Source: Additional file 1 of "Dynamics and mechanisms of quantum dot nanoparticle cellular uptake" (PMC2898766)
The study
The authors expose two human mammary epithelial cell lines, MCF-7 (carcinoma) and MCF-10A (non-tumorigenic), to quantum dots (fluorescent semiconductor nanocrystals) with different surface coatings, and examine how the cells and particles interact.

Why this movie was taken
It belongs to the live-cell kinetic study of MCF-7 cells incubated with carboxylic acid-coated quantum dots (QD655-COOH), which carry no targeting molecule. It is a single field, shown as phase contrast (grey) overlaid with red; red is taken to be quantum dot fluorescence, collected around 655 nm. Quantum dots suspended in the medium also contribute background fluorescence, which varied during the experiment; whether the movie was corrected for this is not stated. Cells were kept on the microscope at 37°C and 5% CO2. Images were taken every 20 min during 40 h of incubation; no clock or scale bar is visible in the first and last frames, so the exact times of those frames are unsure.

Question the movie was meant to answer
How does the quantum dot signal associated with living cells behave over time, and where is it found?

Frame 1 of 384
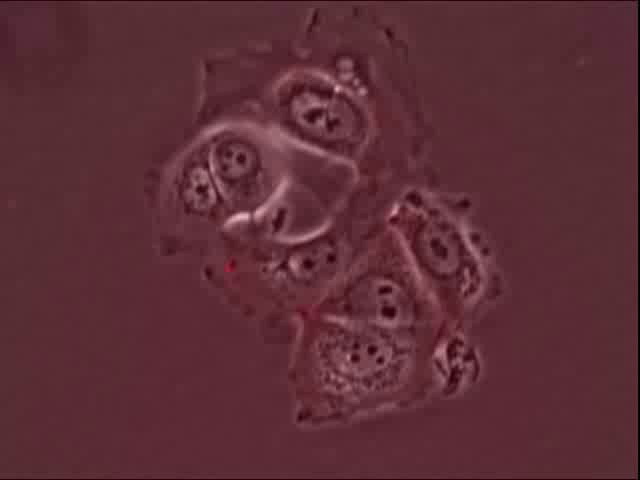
MCF-7 cells are carcinoma cells that keep an epithelial habit, adhering to one another in flat islands, and here a small island with seven visible nuclei, so about six or seven cells, sits in medium containing QD655-COOH. These particles carry negatively charged carboxyl groups and no ligand, so any association must rely on nonspecific adsorption to membrane, matrix or protein coats. In other cells, carboxyl QD655 is taken up by endocytosis, reaching early endosomes by 6 h and late endosomes or lysosomes by 24 h (mesenchymal stem cells, PMC5480321). The experiment asks whether that happens here, and whether the cells accumulate, retain, dilute or lose the signal.

The island looks viable and active: most nuclei are smooth-edged with dark, prominent nucleoli, and one cell has a granular, vesicle-rich zone around its nucleus. The rounded area in the middle has no organelles or nucleus and a phase-bright margin, so it is probably a gap in the sheet or a very thin lamella, with a short dark ruffle or scrap of debris in it. In the outer pair of nuclei on one flank, a curved border runs between them and the upper nucleus lies within its own round outline, so two closely fitted cells are likely.

Quantum dots are already associated with the island, as weak signal along some cell–cell borders and at corners where cells meet, plus a brighter spot near one outer margin. Nuclei show no distinct signal. The particles may be surface-bound or newly internalized; this view cannot separate them. The diffuse signal over cell-free areas probably comes largely from suspended dots, so only local enrichment above it is informative.

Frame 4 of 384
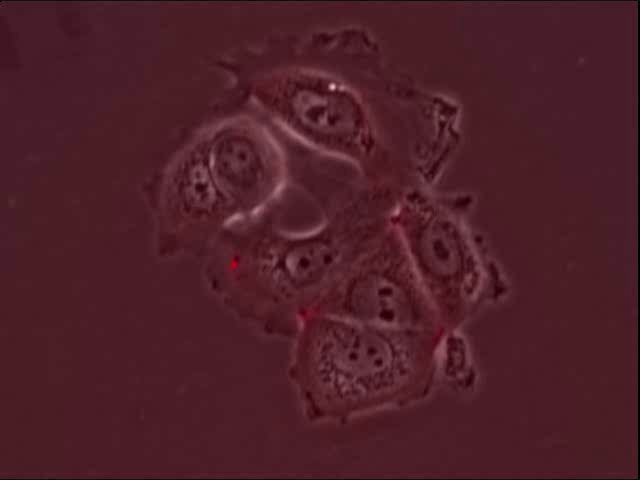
The island's margin is remodelling while its cell–cell contacts hold, over a single imaging step (20 min). Cells at the top have drawn back a broad, thin lamella on one side and now show dark, ruffled edges at the top and the opposite flank, the kind of turnover that actin-driven protrusion and retraction would produce. The adjacent upper cell has become more tapered, and most of the clear vesicles or blebs beside it are gone. The dark ruffle at the island's lower corner has narrowed; it holds no nucleus and looks like part of a neighbour's edge.

The dark object in the central clear area has disappeared and the area itself has narrowed as the edges around it moved, which fits a gap or thin sheet being reshaped by its neighbours.

Quantum dots remain at the same junctional corners and marginal spot, so these deposits are stable. They stand out more, and faint signal now appears along the upper cell's edges, but lower background could account for some of this; uptake is not established.

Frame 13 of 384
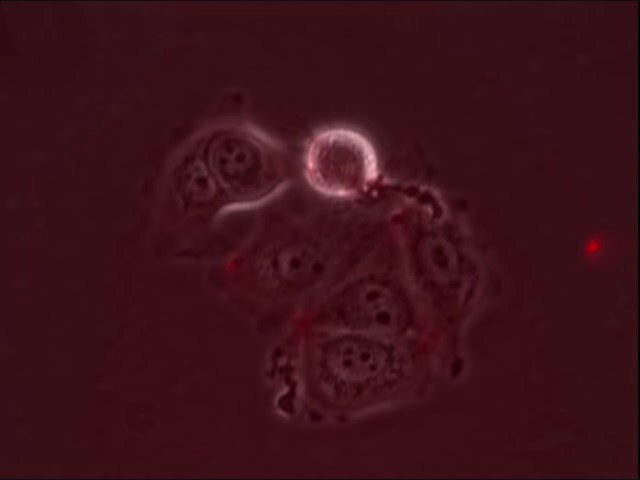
The uppermost cell has given up most of its spread adhesion and become a phase-bright sphere. Over roughly an hour, its body first shortened and thickened while its lamella withdrew, then it rounded within about one imaging step, moving toward the island. A dark, beaded strand still links it to the neighbouring cell, probably retraction fibres or collapsed lamella. Mitotic rounding, through cortical actomyosin tension and loss of focal adhesions, fits well, but no chromosome plate is visible, so detachment or early death remains possible. The central clear area shrank to almost nothing as this happened, having been reshaped by its neighbours' edges throughout.

Quantum dots persist at the junctional corners, though the field is dimmer and softer. Signal at the sphere's rim and base may simply be existing particles gathered into a smaller area. The bright spot away from the cells is probably a particle aggregate, not uptake.

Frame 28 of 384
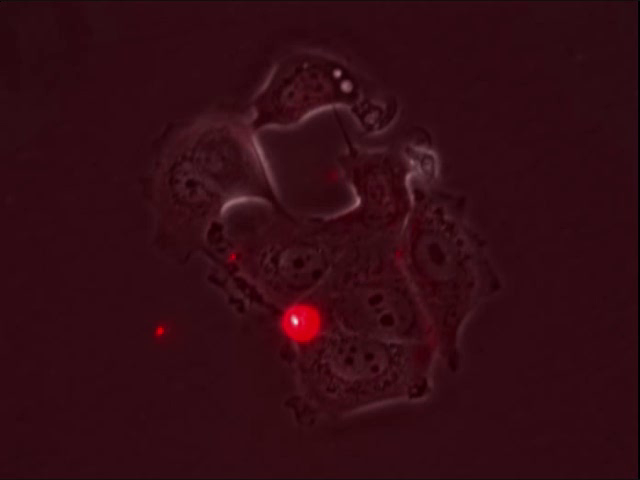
The rounded cell was in mitosis: it has completed cytokinesis, which rules out my earlier alternatives of detachment or early death. It pinched into two nearly equal lobes, as an actomyosin ring would do, and within about one further imaging step both daughters had flattened and begun to spread. They then moved apart, one outward and the other against the island, leaving a cell-free gap bounded by their neighbours. A thin dark strand running from the upper daughter toward its sister is probably a residual intercellular bridge or retraction fibre. The whole sequence took roughly 100 min if images are 20 min apart.

Both daughters carry faint quantum dot haze, so each may have inherited particles, but their thickness and the background prevent measuring a split. The marginal spot and the deposits on the island's far border persist. The intense body now over a junctional corner is probably a drifting aggregate: a similar one lay off the cells shortly before. Its abrupt arrival argues against gradual uptake.

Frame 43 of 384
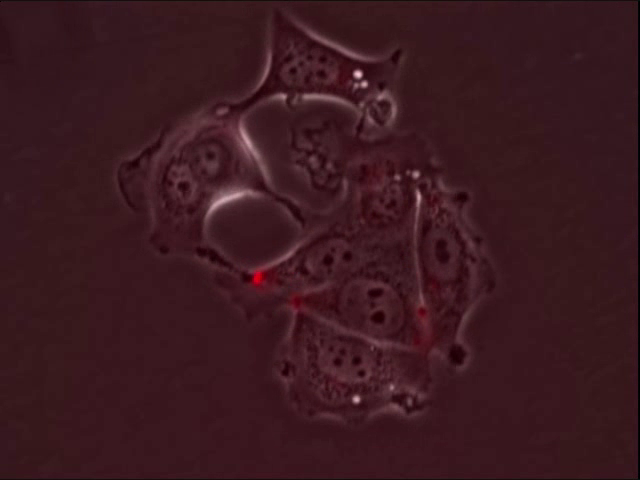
The daughters are respreading after division by rapid, ruffling protrusion. Over roughly 100 min, the upper one pulled into an angular shape with concave edges under tension, while ruffles came and went at its tips. The lower one now sends a thin, folded lamella into the gap. Clear, round vesicles near the ruffles change size and number between images; they are probably macropinosomes, a nonselective route that could take in particles, though none is distinctly labelled. The second gap has widened, so neighbouring cells are pulling apart while strands still join them.

The intense body left the junction, drifted beyond the island and was gone, confirming it was never anchored. The junctional deposit it had hidden remains. The marginal deposit, where a strand joins the island, more than doubled in signal within a single imaging step at the start of the interval, as a ruffled strand drew up to it, and has held that level since, even as background fell. So abrupt a gain fits capture of a drifting aggregate, or merging of nearby deposits, better than steady uptake. Faint specks near the lower daughter's nucleus may be early uptake, but surface particles remain possible.

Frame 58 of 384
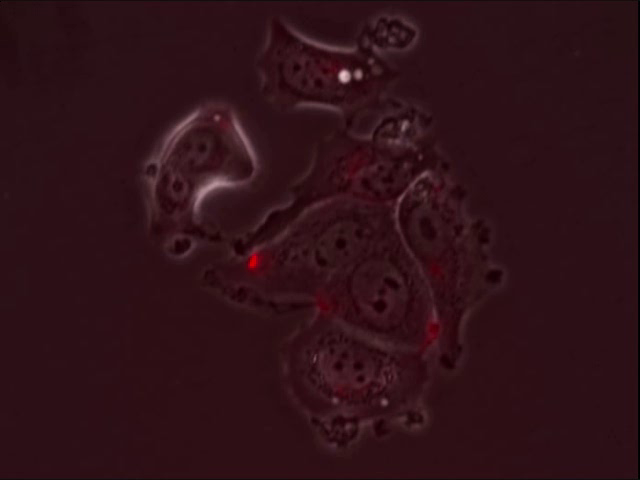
The outer body on the island's flank is breaking away from its neighbours. Over roughly 100 min, first its strand between the two gaps gave way, joining them into one open bay, then its link to the upper daughter thinned to a thread and vanished. Its smooth, concave, phase-bright edges suggest contractile tension outpacing adhesion; only a beaded strand remains at its lower end. It holds two nuclei, and the curved border between them, sharp in the first images, is now indistinct, so either two closely fitted cells or one binucleate cell could explain it. Meanwhile the lower daughter pushed a vesicle-rich ruffle along its neighbour's exposed margin, and the upper daughter's ruffles switched sides between images.

The brightest quantum dot deposit stayed with the main island as its former neighbour pulled away, so it belongs to the island cell, not to the strand. Diffuse patches beside both daughters' nuclei and below the lowest cell's nucleus are now clearer. They persist while edges remodel, and background hardly changed, which favours endosomal uptake over surface binding. Nuclei still show no distinct signal.

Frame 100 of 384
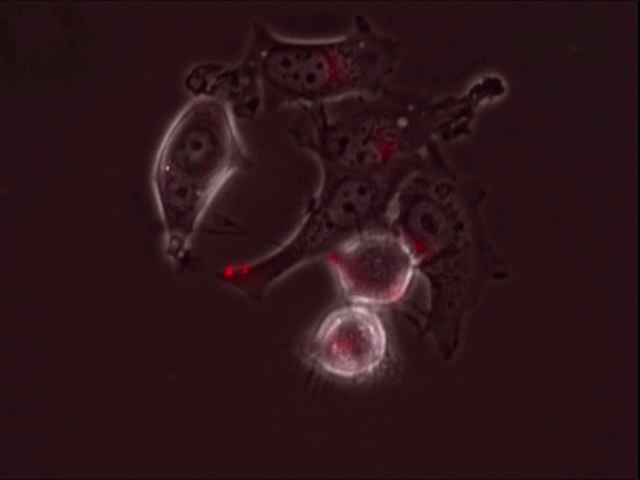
Two neighbouring cells, the large-nucleus island cell and the lowest cell, have rounded almost together, probably to enter mitosis. Both were spread with intact nuclei until, in the last 40 min or so of roughly 4.7 h, they became phase-bright spheres without clear nuclear outlines. Fine radial strands around the lower one look like retraction fibres, which keep mitotic cells anchored. No chromosome plate is visible, so division remains to be confirmed.

The outer body was bridged to the island again by thin ruffles for about two hours, then separated and tapered, so its breakaway was not final.

The brightest quantum dot deposit stretched and split into two foci, which now sit near the tip of the island cell's drawn-out process, so it moves with that cell's edge. In both earlier daughters, signal stays beside the nucleus and is more compact, strengthening the case for endosomal accumulation. The rounded cells keep their particles; their brighter haze may only reflect greater thickness.

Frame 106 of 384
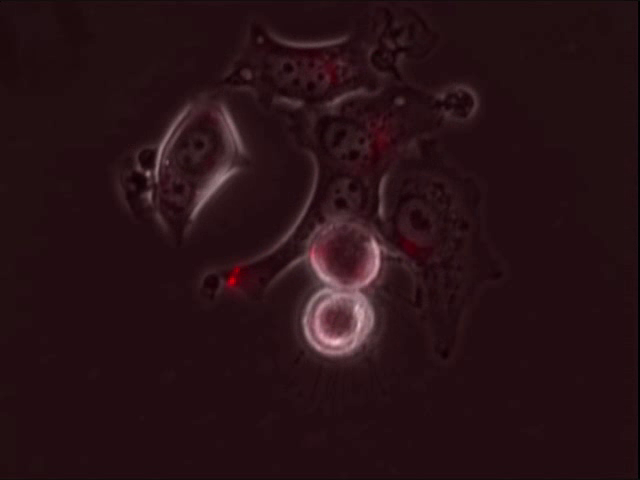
Both rounding cells have completed their shape change and are holding it for about 40 min, as cells in early mitosis would while the spindle assembles. The upper one lost its angular attachment corners and became a smooth sphere; the lower one drew up against it, leaving a fan of fine retraction fibres on the substrate. Neither shows a chromosome plate or furrow, so mitosis remains probable rather than confirmed.

As the upper sphere pulled away from its neighbour on the far border, the quantum dot deposit between them stayed with the neighbour and spread into a crescent beside its nucleus, so most of it belongs to that cell. The deposit on the sphere's opposite corner was instead drawn into its rim. The two foci in the island cell's process remain just behind its tip, which now extends a dark ruffle. The outer body moved its ruffling from its ends to its outer flank, away from the island.

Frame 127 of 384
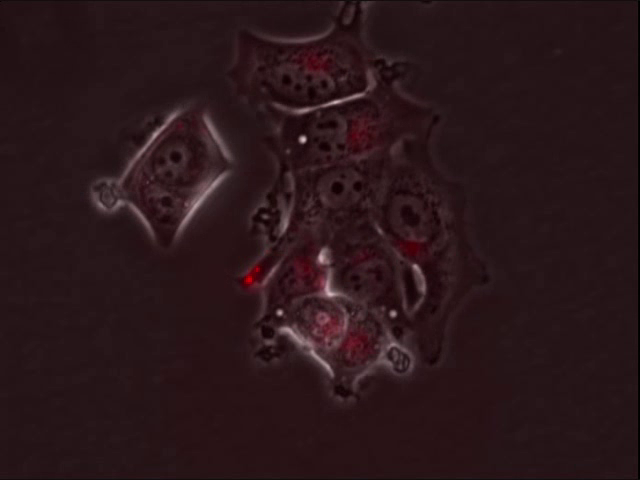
Both rounded cells have divided: over roughly 140 min, the two spheres gave way to four cell bodies, which makes mitosis the secure reading. They held their shape for one more imaging step, then both became lobed and irregular almost together, as cytokinesis and blebbing would produce. The furrows themselves were not resolved. Respreading was slower: the upper pair now lies flat, with a phase-bright border between the two cells and nucleoli clear in one, while the lower pair is still thicker and ruffling.

All four daughters carry quantum dots, so division distributes existing cargo and dilutes it per cell. The split looks uneven in the upper pair, although cell thickness prevents measuring it.

The outer body's ruffles again touched the island, including near the process with the two foci, then lost contact. The foci stayed with the island as that process shortened. Perinuclear signal in the two earlier daughters persists as clustered puncta, consistent with endosomal retention.

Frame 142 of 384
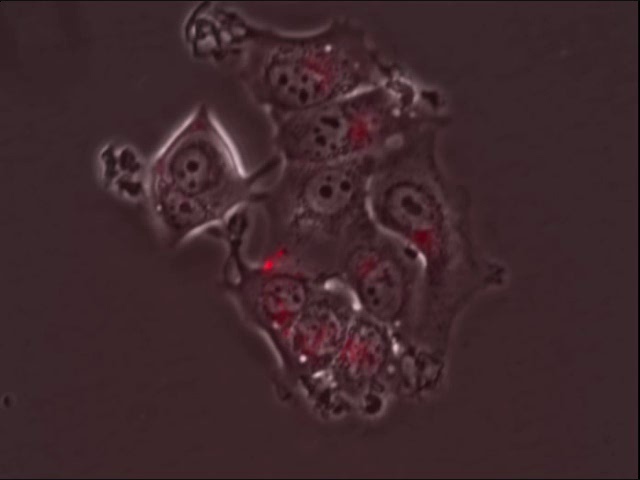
The outer body is rejoining the island, and its contact has held for most of this interval. Over roughly 100 min, its inner flank and the island margin ruffled toward each other, met as a thin bridge and stayed joined. A second, lower contact formed, broke and now appears re-formed as a ruffled process reaching the nearest daughter, partly enclosing the gap. Whether cadherin junctions have formed cannot be seen.

The four daughters have flattened further, with rounded interphase nuclei. The upper pair has moved apart, while the slit beside the right-hand flanking cell has closed. Phase-bright vesicles near the lower pair's ruffles come and go and carry no distinct label.

Quantum dots in the upper-left daughter have gathered below its nucleus, as endosomal sorting toward the cell centre would produce. The two bright foci are now beside the spreading daughters rather than at an exposed tip, because the margin advanced around them. Background rises late, so small gains in brightness do not show new uptake.

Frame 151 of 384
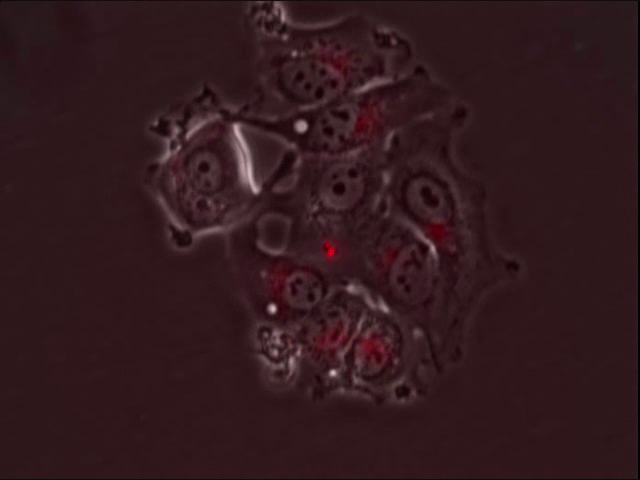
The island is closing around the outer body, so their renewed contact is now broad rather than a bridge. Over roughly an hour, the lower ruffled contact first flattened into a continuous thin sheet, sealing the lower bay into a pocket that then shrank. Next, a strand formed from the outer body's upper end to the island, enclosing a second gap. This order suggests protrusion to contact, followed by lateral extension of adhesion; cadherin is not visible.

The two brightest quantum dot foci moved away from the pocket's edge, about one nuclear width into the island, while staying together. The margin's advance alone no longer explains this. Retrograde surface flow or microtubule transport after internalization could, and the host cell is uncertain here.

In the upper-left daughter, the cluster shifted from below the nucleus to its outer side, as mobile endosomes would. A clear vesicle nearby seems to shrink and brighten, as a maturing macropinosome might, but carries no distinct label.

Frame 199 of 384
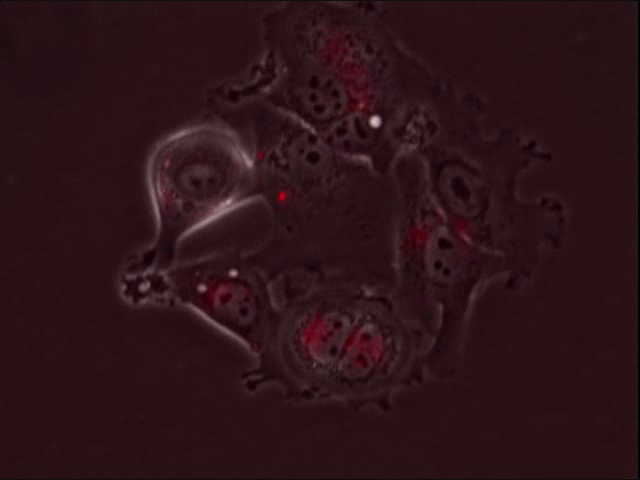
The island is redistributing its cells around a broad, thin central sheet while its hold on the outer body fails and re-forms. Over roughly 5 h, that body lost its inner contacts, contracted into a thick, phase-bright form, then re-established contact, and now sends a process to the ruffling lower-left daughter. A nucleus remains visible inside it, so this rounding was contractile, not mitotic.

The two sisters from the first division, at the top of the island, may be fusing. A bright border ran between them for about the first 4 h; it then became invisible, the upper nucleus slid against the lower one, and their two quantum dot clusters ran together into one band. Fusion or one cell sliding over the other could do this, without any new uptake.

The two brightest quantum dot foci separated and moved toward the outer body, reversing their inward drift. They shifted broadly with the nearest island nucleus, so that cell is probably their host, although membrane-bound cargo cannot be excluded.

The lower pair now shares one rounded outline, its closely apposed nuclei divided only by a thin dark line. They may be tightly packed daughters, or cytokinesis may have regressed. Their clusters stay separate, beside and over the nuclei, where overlap in depth is likelier than nuclear entry.

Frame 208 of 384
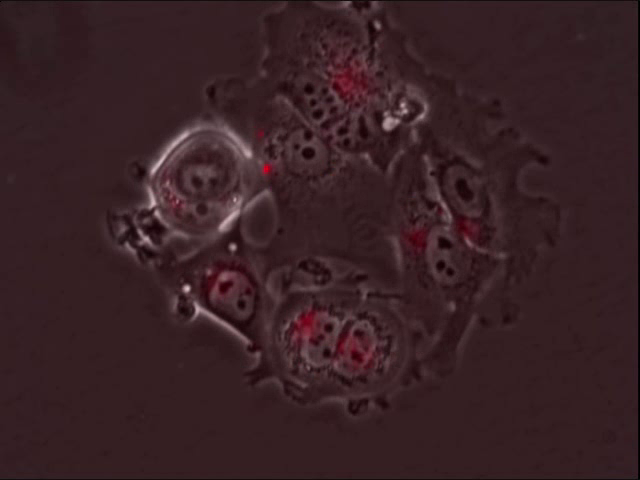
The outer body is swapping one attachment for another, and its gap with the island is being sealed. In roughly an hour, it first retracted its tail from the lower-left daughter, reopening the bay. Ruffles and a thin lamella then spread across, leaving only a small oval pocket. It stays thick while its edge spreads, so contraction and protrusion are running together. Its upper nucleus, with two nucleoli, sits inside a separate circular outline, while the lower nucleus shows as little more than a round nucleolus in a flattened zone beneath it, so one cell may be pressing into another.

The brightest quantum dot focus travelled to this body's contact with the island, while the nearest island nucleus barely moved. This weakens my assignment of that nucleus's cell as host; cargo at the contact or in the outer body fits too. Fine puncta in the outer body's flank look more distinct and lie outside the circular outline, probably as endosomes.

In the uppermost area, the elongated band condensed into one compact cluster serving both nuclei, amid radiating vesicles. This suggests dynein-driven gathering near a shared centrosomal region rather than new uptake, and strengthens the idea that the two sisters now share cytoplasm. The lower pair is little changed.

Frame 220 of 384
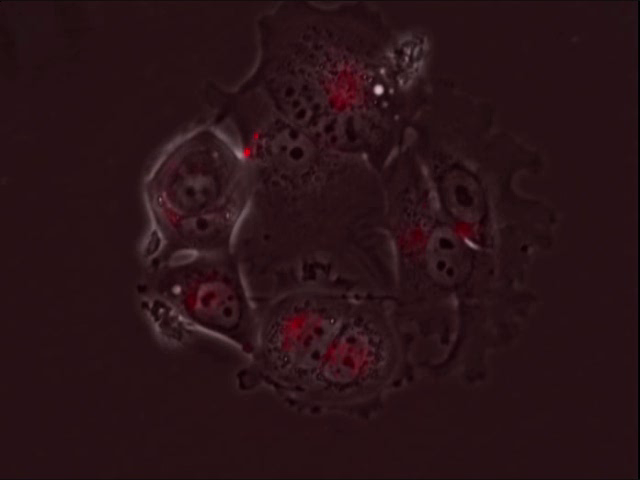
The outer body is spreading back into the island, and its gaps with its neighbours are nearly sealed. Over roughly 80 min, its lower outer contact first drew back, reopening a notch beside the lower-left daughter. A narrow bridge formed and held. Ruffles from that daughter then swept across the notch, and within the last imaging steps the oval pocket closed and only a slit remained outside. The outer body lost much of its rim halo and became angular, as a contracted body does when adhesion spreads the load.

Flattening shows the lower nucleus as a lens pushed against the edge, with a single large nucleolus, while the upper nucleus sits within its own circular outline. That arrangement matches a cell-in-cell structure: in MCF-7 entosis, the outer cell's nucleus is pushed to the periphery and becomes crescent-shaped (PMC5624876). A binucleate cell is less likely but not excluded. Quantum dot signal lines the seam outside the inner outline, as it would if the outer cell held it.

The brightest focus moved up the contact toward its fainter partner, which barely moved, so they are separate cargoes. Perinuclear clusters elsewhere persist, supporting retention.

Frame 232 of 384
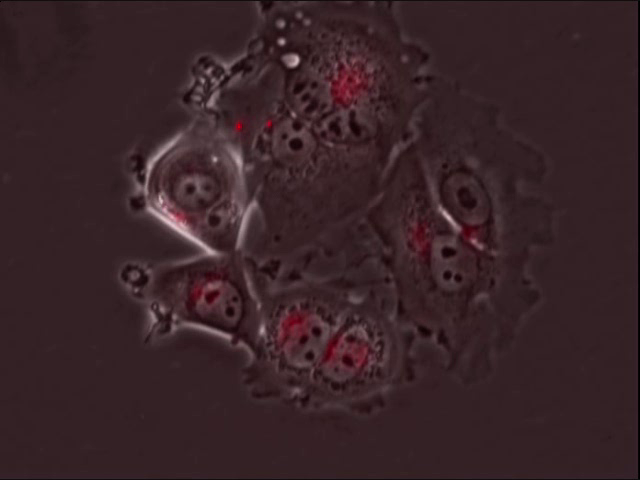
The outer body has let go of its lower-left neighbour again while the island reaches round its upper end. Within the first imaging step or so, their nearly closed slit opened into a broad notch, and the outer body's free edge became straight and phase-bright, as contractile tension would produce. Late in this roughly 80-min interval, a thin ruffling lamella filled the bay between the uppermost cell and the outer body. In the central sheet, a large ruffle travelled along the border above the lower pair, leaving an oblique new edge, so neighbouring lamellae are probably competing for or overlapping on that space.

The lower nucleus has become rounder, while the upper one stays within its circular outline and the quantum dot seam still lies outside that outline. Two nested cells, as in entosis, now look likelier than one binucleate cell.

The brightest quantum dot focus left the contact's corner as the lamella spread and parted from its fainter partner, so it is probably carried in or on the island's sheet. Perinuclear clusters persist, that of the uppermost area more granular, suggesting retained endosomal cargo.

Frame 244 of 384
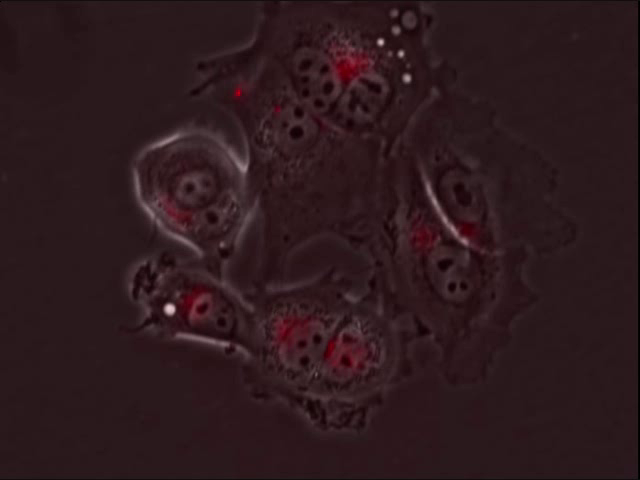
The island's cells appear to be drinking in medium by ruffle-driven macropinocytosis. In the uppermost cell, vesicles on one flank dwindled first; dark ruffles then rose on the opposite flank, and within about one imaging step a group of phase-bright vesicles lay there. The lower-left daughter likewise made bright vesicles behind its ruffling tip, changing in size and number over this roughly 80-min interval. None carries distinct quantum dot signal, so fluid uptake, if that is what they are, seems to deliver too little cargo per vesicle to stand out; sealing of each vesicle is not resolved.

The uppermost two nuclei now lie side by side, facing one compact cluster, under a single outline with no border seen around either, so a fused, binucleate cell looks increasingly likely. The cluster condensed again beside them.

The outer body lost its pointed corners and much of its halo, leaving only a narrow link below, while the lamella over its upper end partly withdrew. A ruffle in the central sheet gave way to an arched edge, either a lamella or an opening gap.

The brightest focus moved farther along the upper sheet, away from its fading partner. The other perinuclear clusters persist while the suspended signal is steady, supporting retention.

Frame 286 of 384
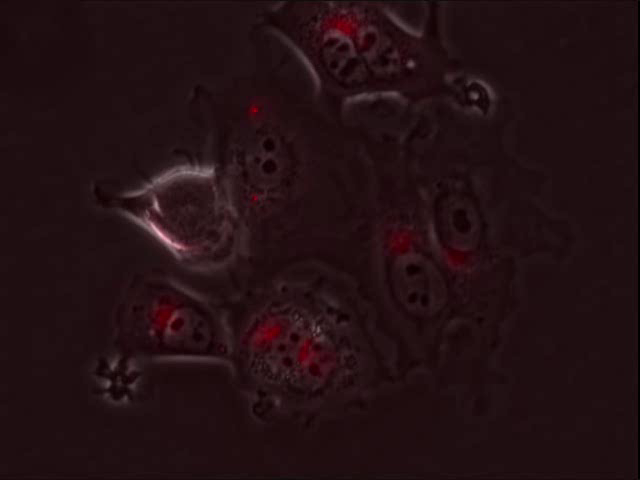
The inner of the two nested cells in the outer body appears to be entering mitosis while its host stays in interphase. For most of this roughly 4.7-h interval the body became triangular with both nuclei clear. In the last 40 min or so the inner cell rounded up inside it, gaining a complete phase-bright rim and losing its nuclear outline and nucleoli, while the lower, outer nucleus kept its nucleolus; the whole body then thickened. No chromosome plate is visible. Two nuclei in one cytoplasm would be expected to enter mitosis together, so this favours a cell-in-cell structure over a binucleate cell. The quantum dots form an arc outside the inner cell's rim, so they belong mainly to the host, squeezed into a crescent by the rounding rather than newly acquired.

The uppermost, binucleate-looking cell pulled off the central sheet under tension, leaving concave edges, and both discrete foci stayed behind with the island cell. The fainter one travelled from above its nucleus to a vesicle-rich zone below it, as endosomal transport would produce. This strengthens that cell as the host, which I had doubted.

The lower pair's lamella covered the arched edge. Perinuclear clusters persist under a steady background, supporting retention.

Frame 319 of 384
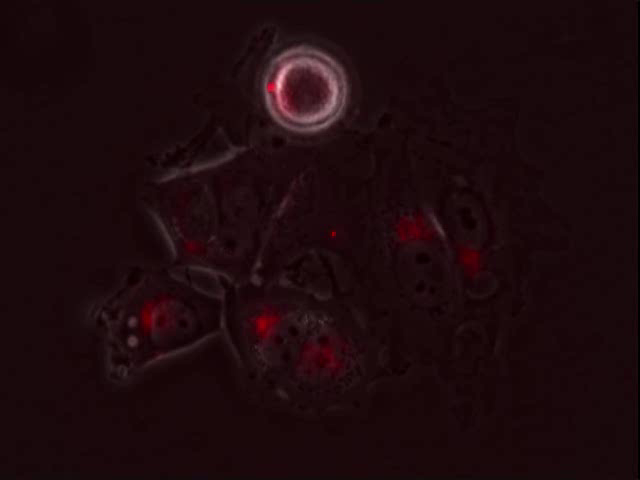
The inner cell has divided inside its host. It stayed rounded for about 80 min, then a phase-bright partition split it into two compartments, and within the next hour each contained a new nucleus with nucleoli. The host's nucleolus stayed visible below throughout, so only one of the two occupants entered mitosis. No furrow was resolved. Division of an internalized cell is known from MCF-7 entosis, in about 9% of inner cells (PMC9102690). The host's quantum dots remained as an arc outside the partitioned cell and then gathered at its lower corner. The group has since flattened against the island and the lower-left daughter.

The uppermost cell retracted, lost both nuclear outlines together and became a sphere within about two imaging steps, drawing toward the island. It has held that shape for about 100 min, so mitosis is likely. The sphere has roughly one and a half times the volume of the one that began the movie's first division, so the two sisters probably fused into one binucleate cell that is now dividing. Its perinuclear cluster spread around the periphery, as dispersing endosomes would.

The upper quantum dot focus, formerly beside the island nucleus, now abuts or overlaps the sphere's rim, so its host is uncertain again. The fainter focus travelled outward into the central sheet, consistent with microtubule transport or membrane flow. Other clusters persist.

